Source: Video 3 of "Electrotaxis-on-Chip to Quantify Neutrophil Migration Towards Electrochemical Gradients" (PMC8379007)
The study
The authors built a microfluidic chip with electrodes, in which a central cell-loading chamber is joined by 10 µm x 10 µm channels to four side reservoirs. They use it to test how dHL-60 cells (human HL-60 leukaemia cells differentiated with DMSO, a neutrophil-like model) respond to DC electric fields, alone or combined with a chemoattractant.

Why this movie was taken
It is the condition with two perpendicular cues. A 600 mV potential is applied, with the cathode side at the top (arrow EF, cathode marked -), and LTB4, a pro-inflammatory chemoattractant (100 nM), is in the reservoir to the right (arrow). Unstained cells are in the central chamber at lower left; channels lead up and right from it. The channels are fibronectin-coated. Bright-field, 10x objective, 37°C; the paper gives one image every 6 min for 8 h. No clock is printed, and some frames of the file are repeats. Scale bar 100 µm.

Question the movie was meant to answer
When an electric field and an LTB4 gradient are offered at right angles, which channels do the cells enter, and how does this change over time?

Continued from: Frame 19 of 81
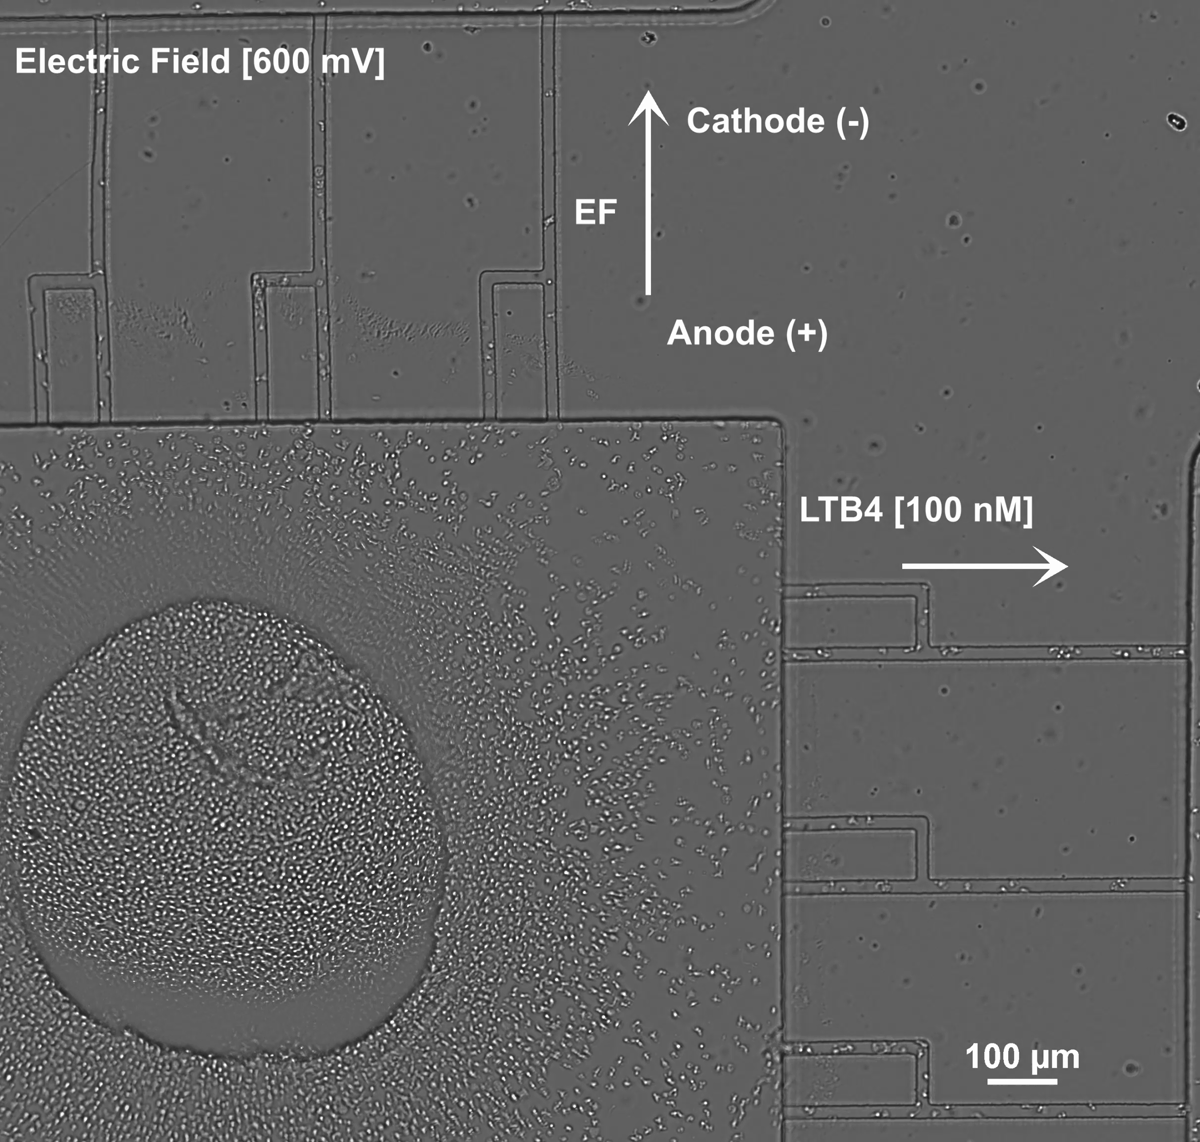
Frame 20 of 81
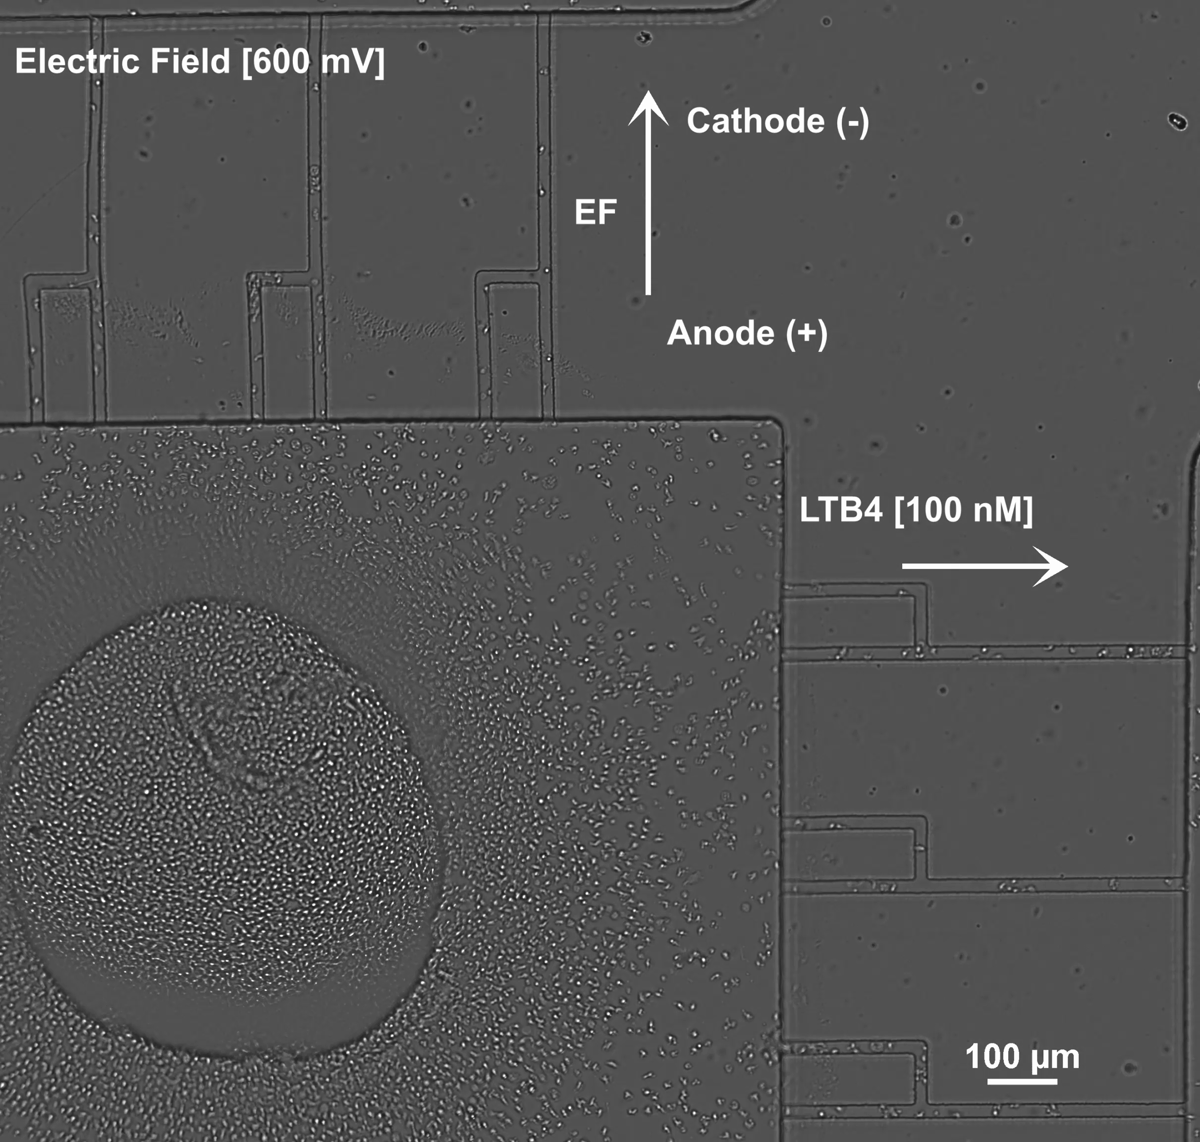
The dHL-60 cells keep passing through the LTB4 loops, now most clearly in the upper two. In the uppermost, a body has appeared at the far bend and others crowd the foot of the connecting leg, while cells still sit near the mouth behind them. I cannot say which cell reached the bend, so no speed follows. The middle loop's entry leg has thinned, leaving a body in the connecting leg, while the uppermost straight channel holds bodies near its reservoir end. BLT1 signalling is probably keeping fronts stable along the gradient.

On the cathode arm, the channel nearest LTB4 gives its most consistent step so far. Two bodies lie in mid-channel beyond the one seen before, the round body has edged on, and the distal pair has gained a further 30 µm or so, close to 5 µm/min, its third forward step in a row. Field-biased fronts would do this, although a small rounded pair could also be carried by slow flow. The middle channel remains obstructed.

The line along the LTB4-facing wall below the corner has loosened, consistent with temporary wall-following. The loaded crowd remains dense.

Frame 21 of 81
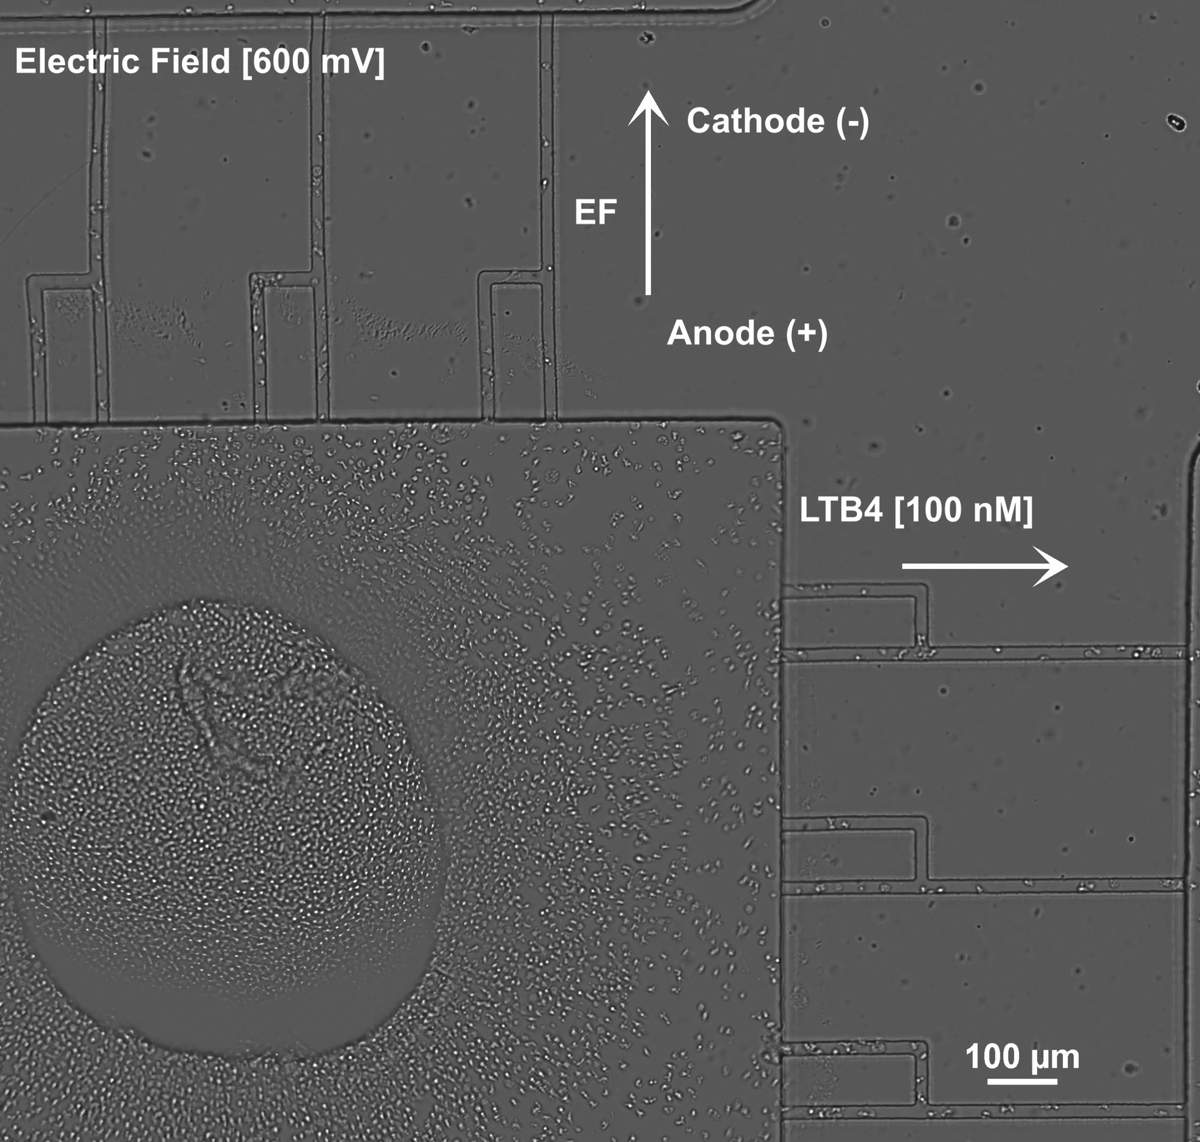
The dHL-60 cells keep feeding the LTB4 arm, and the clearest step is again round a bend. In the uppermost loop, the body at the far bend has gone and more bodies now sit at the foot of the connecting leg and the junction, while others occupy the entry leg behind them. That sequence fits a cell turning the corner and rejoining the straight channel with its front still biased by BLT1. The middle loop's connecting leg has emptied while bodies appear in its entry leg, probably new arrivals. The long group near the uppermost reservoir has loosened, but I cannot tell whether any cells left.

The cathode channel nearest LTB4 has slowed but not reversed: its mid-channel bodies, the round body and the distal pair have each edged a few to about 15 µm farther on. Cells in the farthest channel have changed places without a shared direction.

Between the port and the cathode-facing wall, chamber cells form more short chains and clumps, consistent with renewed transient contact as that zone fills. The loaded crowd's sharper crease suggests local rearrangement or refocusing, not depletion.

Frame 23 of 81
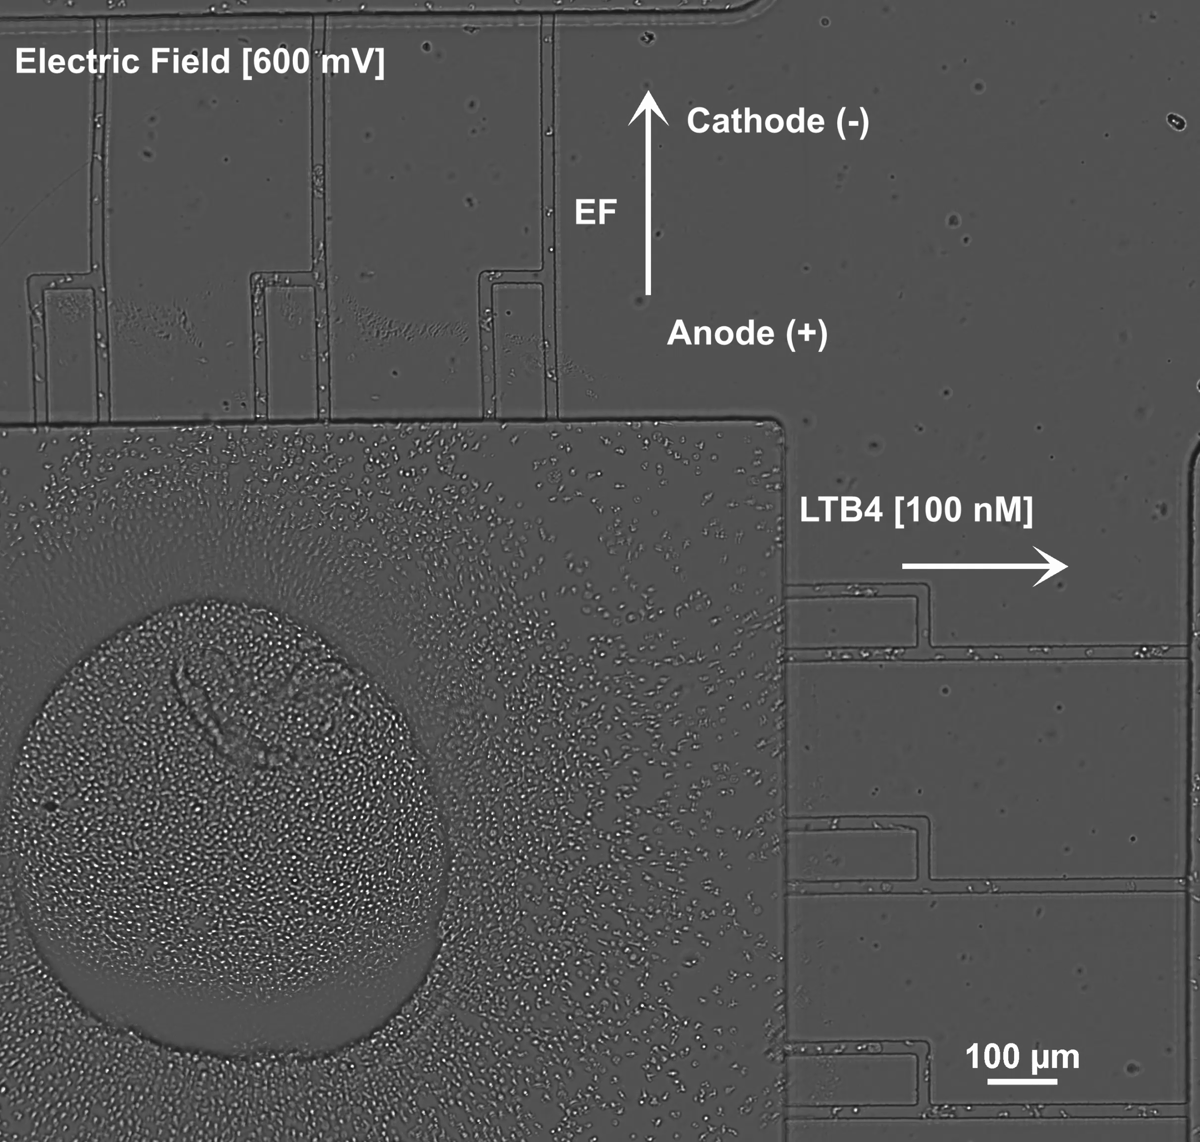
The dHL-60 cells keep moving up the LTB4 arm, and the uppermost loop gives follow-through after a bend. Its connecting leg and junction have largely cleared, while bodies now lie farther along the straight channel. If the junction cells are the ones now in mid-channel, they covered roughly 90 µm in about 12 min, a plausible crawling speed. The compact group beside the reservoir includes bodies that have been there from the start, so it is not all new arrivals. Behind, a fresh cluster occupies the entry leg and a train fills the chamber-side straight leg, so BLT1-guided recruitment probably continues. The lowest loop also remains well populated.

In the cathode channel nearest LTB4, the distal pair has gained another 40 µm and the round body about 30 µm, both toward the cathode, while a mid-channel body has moved on slightly and another seems to have dropped back. That is a net cathode-ward shift, steadier than random reversals would give, though slow flow could add to it.

Near the cathode-facing wall, short chains have loosened while the zone itself keeps filling with single cells, supporting transient contact rather than lasting aggregation. The loaded crowd remains dense, with only its crease reshaped.

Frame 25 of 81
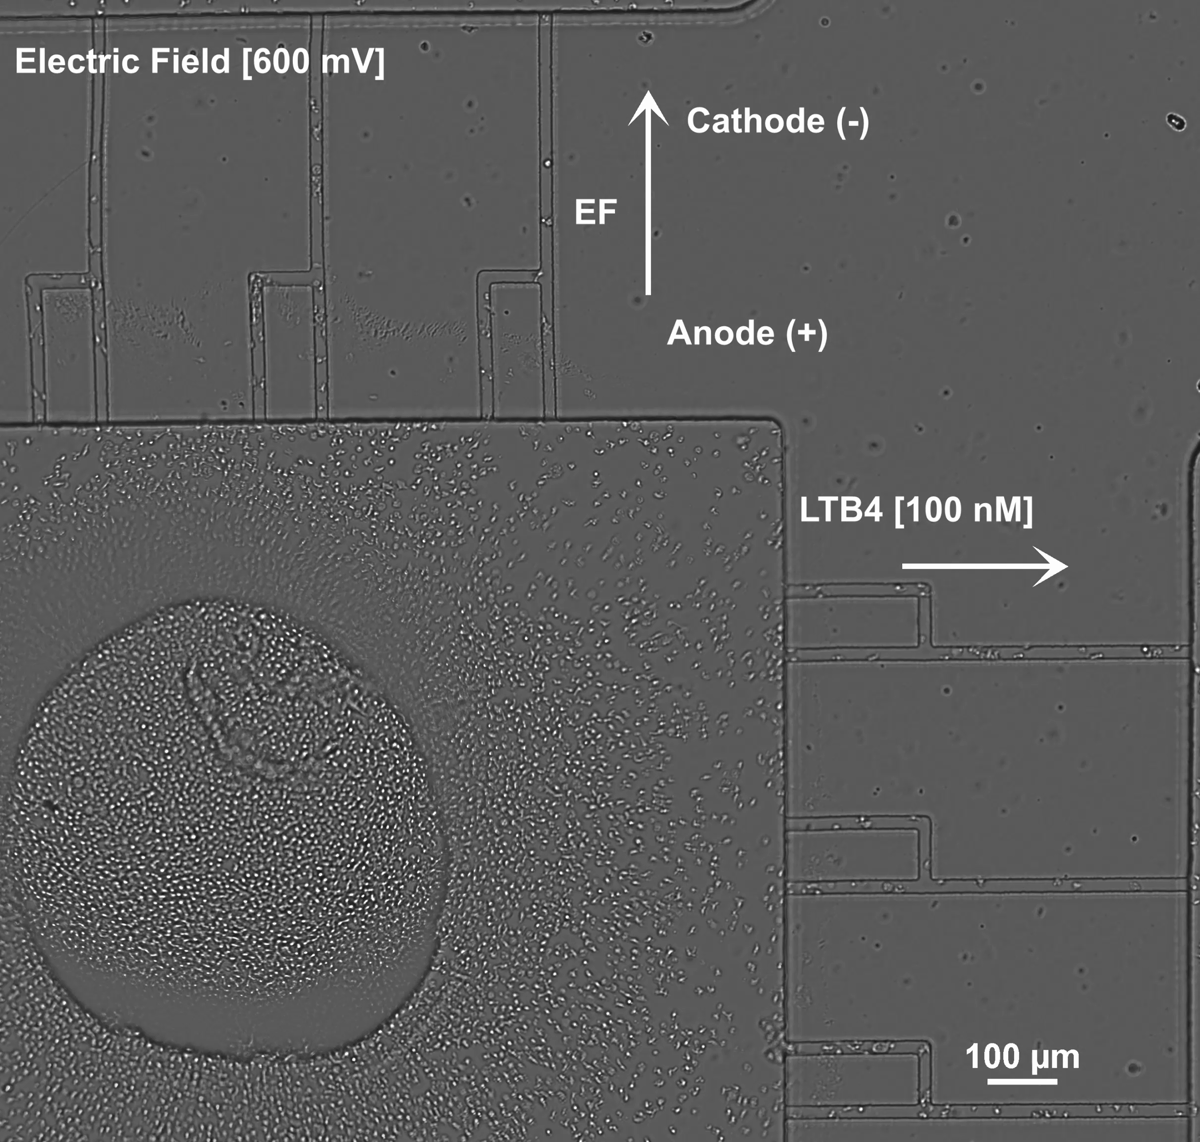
The dHL-60 cells give the clearest sequence yet of a group rounding a bend toward LTB4. In the uppermost loop, a cluster in the entry leg was followed by one in the connecting leg, which then cleared, while a compact group built up midway along the straight channel. If the first step was one cluster, it covered about 135 µm in 6 min, or 23 µm/min. DMSO-differentiated HL-60 cells in an LTB4 gradient have been reported at up to 15 µm/min (PMC7804120), so at least some of the cells were probably different ones. Part of the straight-channel group was already past the junction, and a train in the chamber-side straight leg could also have supplied it. New bodies in the entry leg suggest resupply, and the lower loops stay occupied.

On the cathode arm, the distal pair in the channel nearest LTB4 completed its run, coming to within about 15 µm of the reservoir before it was no longer seen. It had travelled about 125 µm in some 40 min, roughly 3 µm/min, so this advance was sustained. Bodies from that channel's loop corner now sit higher in its straight leg. In the middle channel, a cell has got past the lodged round body while others queue behind it.

The line along the upper LTB4-facing wall has thinned again, consistent with temporary wall-following. The loaded crowd remains dense.

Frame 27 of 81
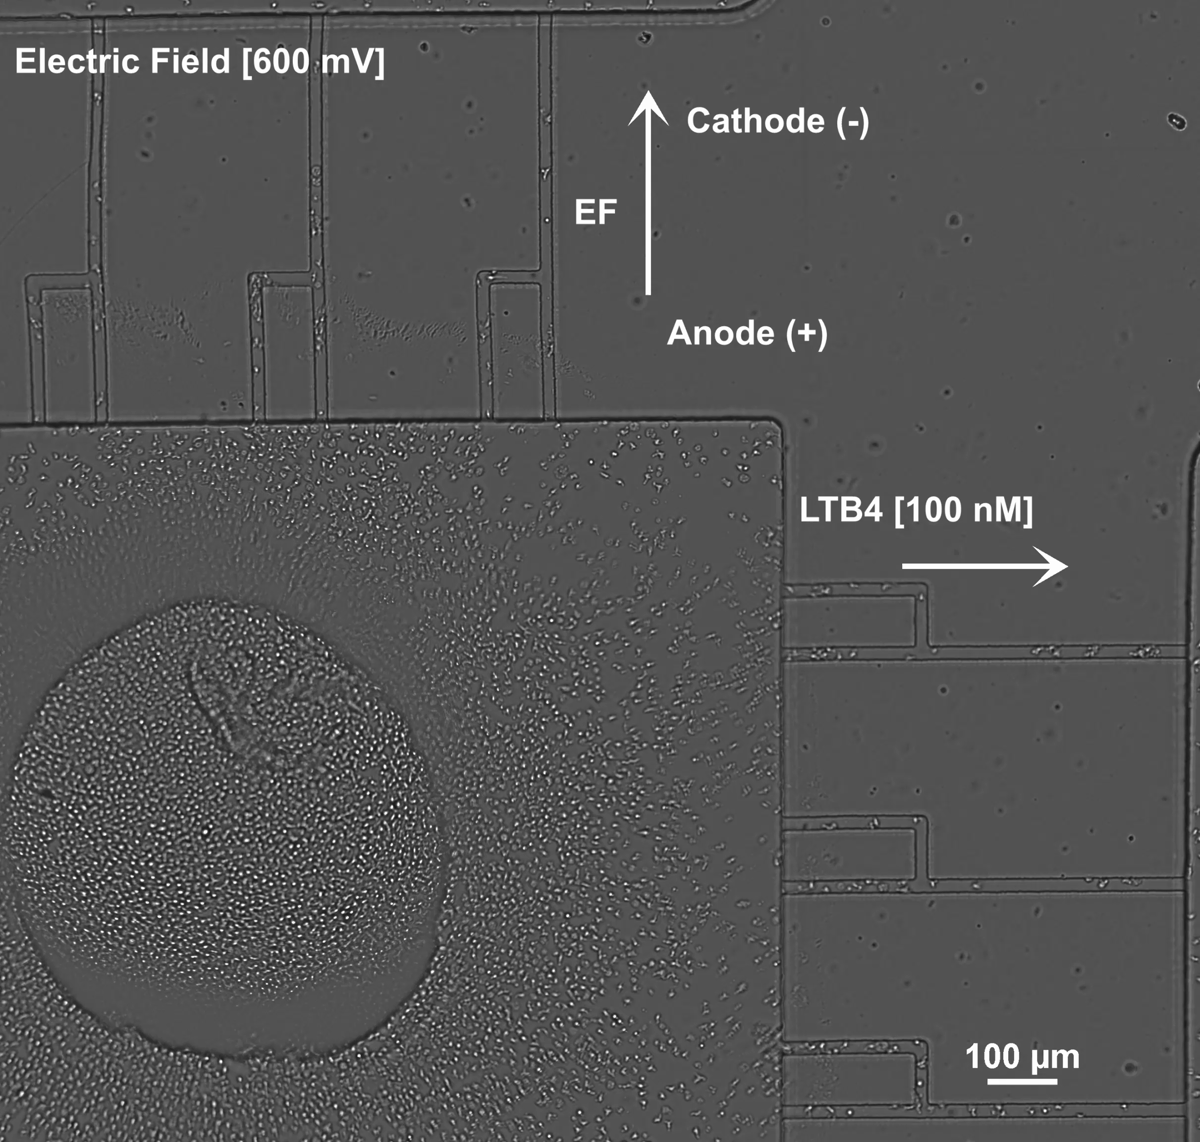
The dHL-60 cells past the loops keep advancing toward LTB4, so the group noted earlier has followed through instead of stalling. In the uppermost straight channel, the bodies that lay midway moved to a group nearer the reservoir. If it is the same group, almost all of that shift, roughly 110 µm, came in the first 6 min, and the group then slowed and spread. Such a step is fast for these cells, so some mixing with others is likely. More bodies lie just inside that channel's mouth, bodies have moved into the lowest loop's connecting leg, and the middle straight channel has bodies farther along. Persistent BLT1-biased fronts, with recruitment from the chamber, would explain progress on all three routes.

The cathode channel nearest LTB4 shows steady progress too: its leading body gained about 35 µm in each of two steps, near 6 µm/min, while the small round body stayed put. In the middle channel, the lodged round body has not moved and the cells behind it have loosened toward the chamber, which an obstruction explains as well as unstable polarity.

The port crowd remains dense, with only its crease reshaped.

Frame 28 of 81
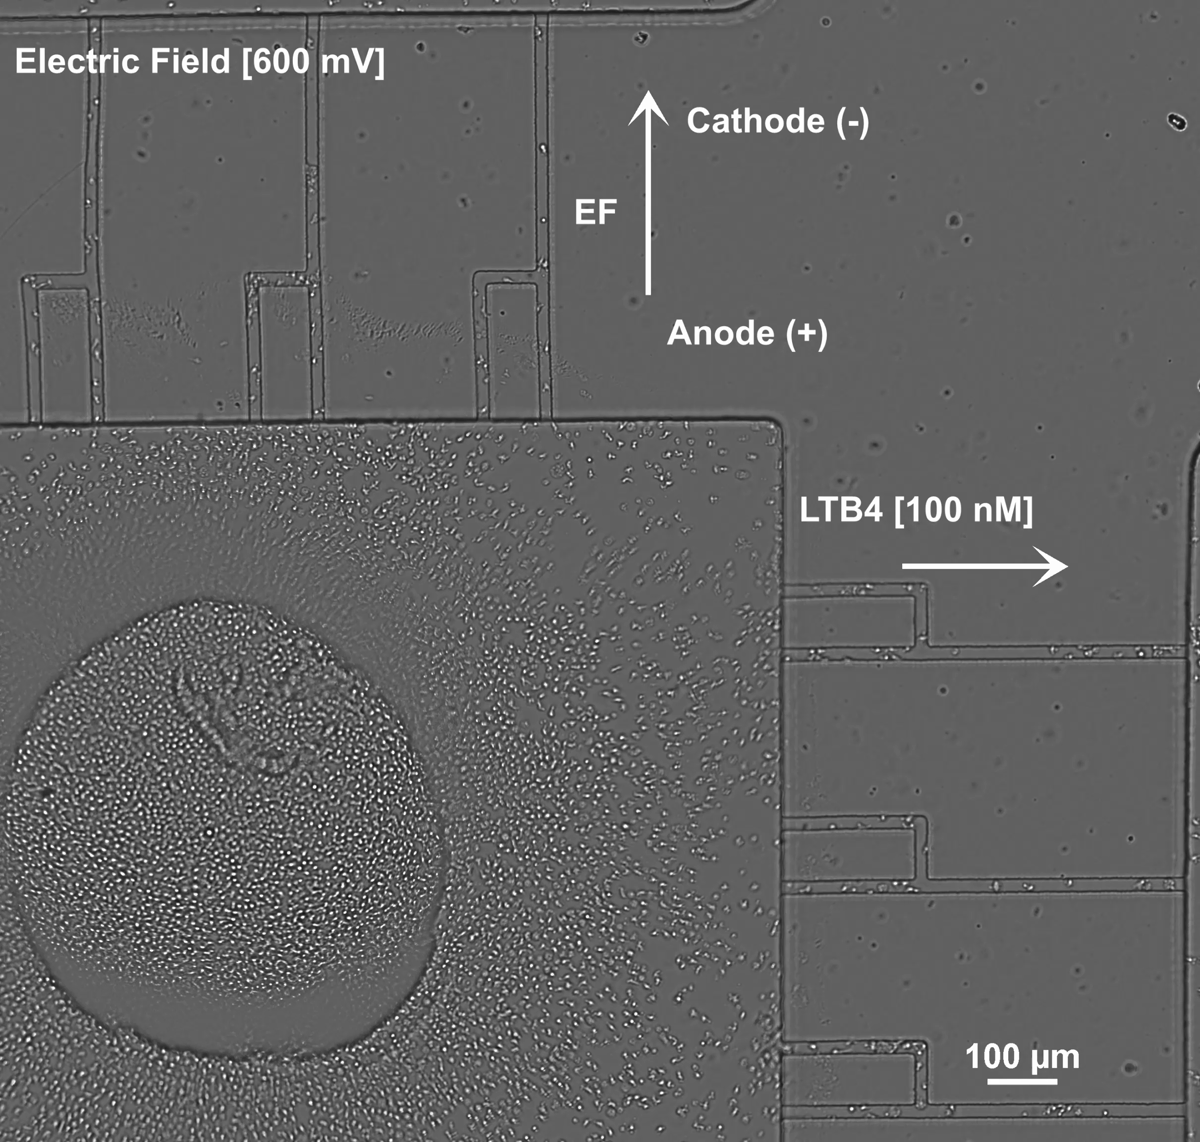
The dHL-60 cells now move forward on both arms. In the middle cathode channel, the bodies plugging the loop corner have not moved since the start, but cells have come to occupy the connecting leg beyond them, so some do reach it. In the channel nearest LTB4, a body lies about 40 µm closer to the cathode, continuing its advance, and another has appeared close to the reservoir. If that second one is the former leader, it covered about 115 µm in 6 min, unusually fast, so it may be a different cell. New bodies also sit just past the loop junction. Field-biased fronts could produce this, on top of the earlier completed run in this channel.

The LTB4 arm keeps its supply line. In the uppermost loop, the entry-leg cluster has moved deeper, about 60 µm or 10 µm/min if it is the same group, with bodies at the far bend ahead of it. The compact group in the straight channel beyond has loosened, with bodies spread toward the reservoir, probably because BLT1-guided cells crawl at different speeds.

In the chamber, cells again line the LTB4-facing wall up to the corner, a recurring gathering. The loaded crowd remains dense.

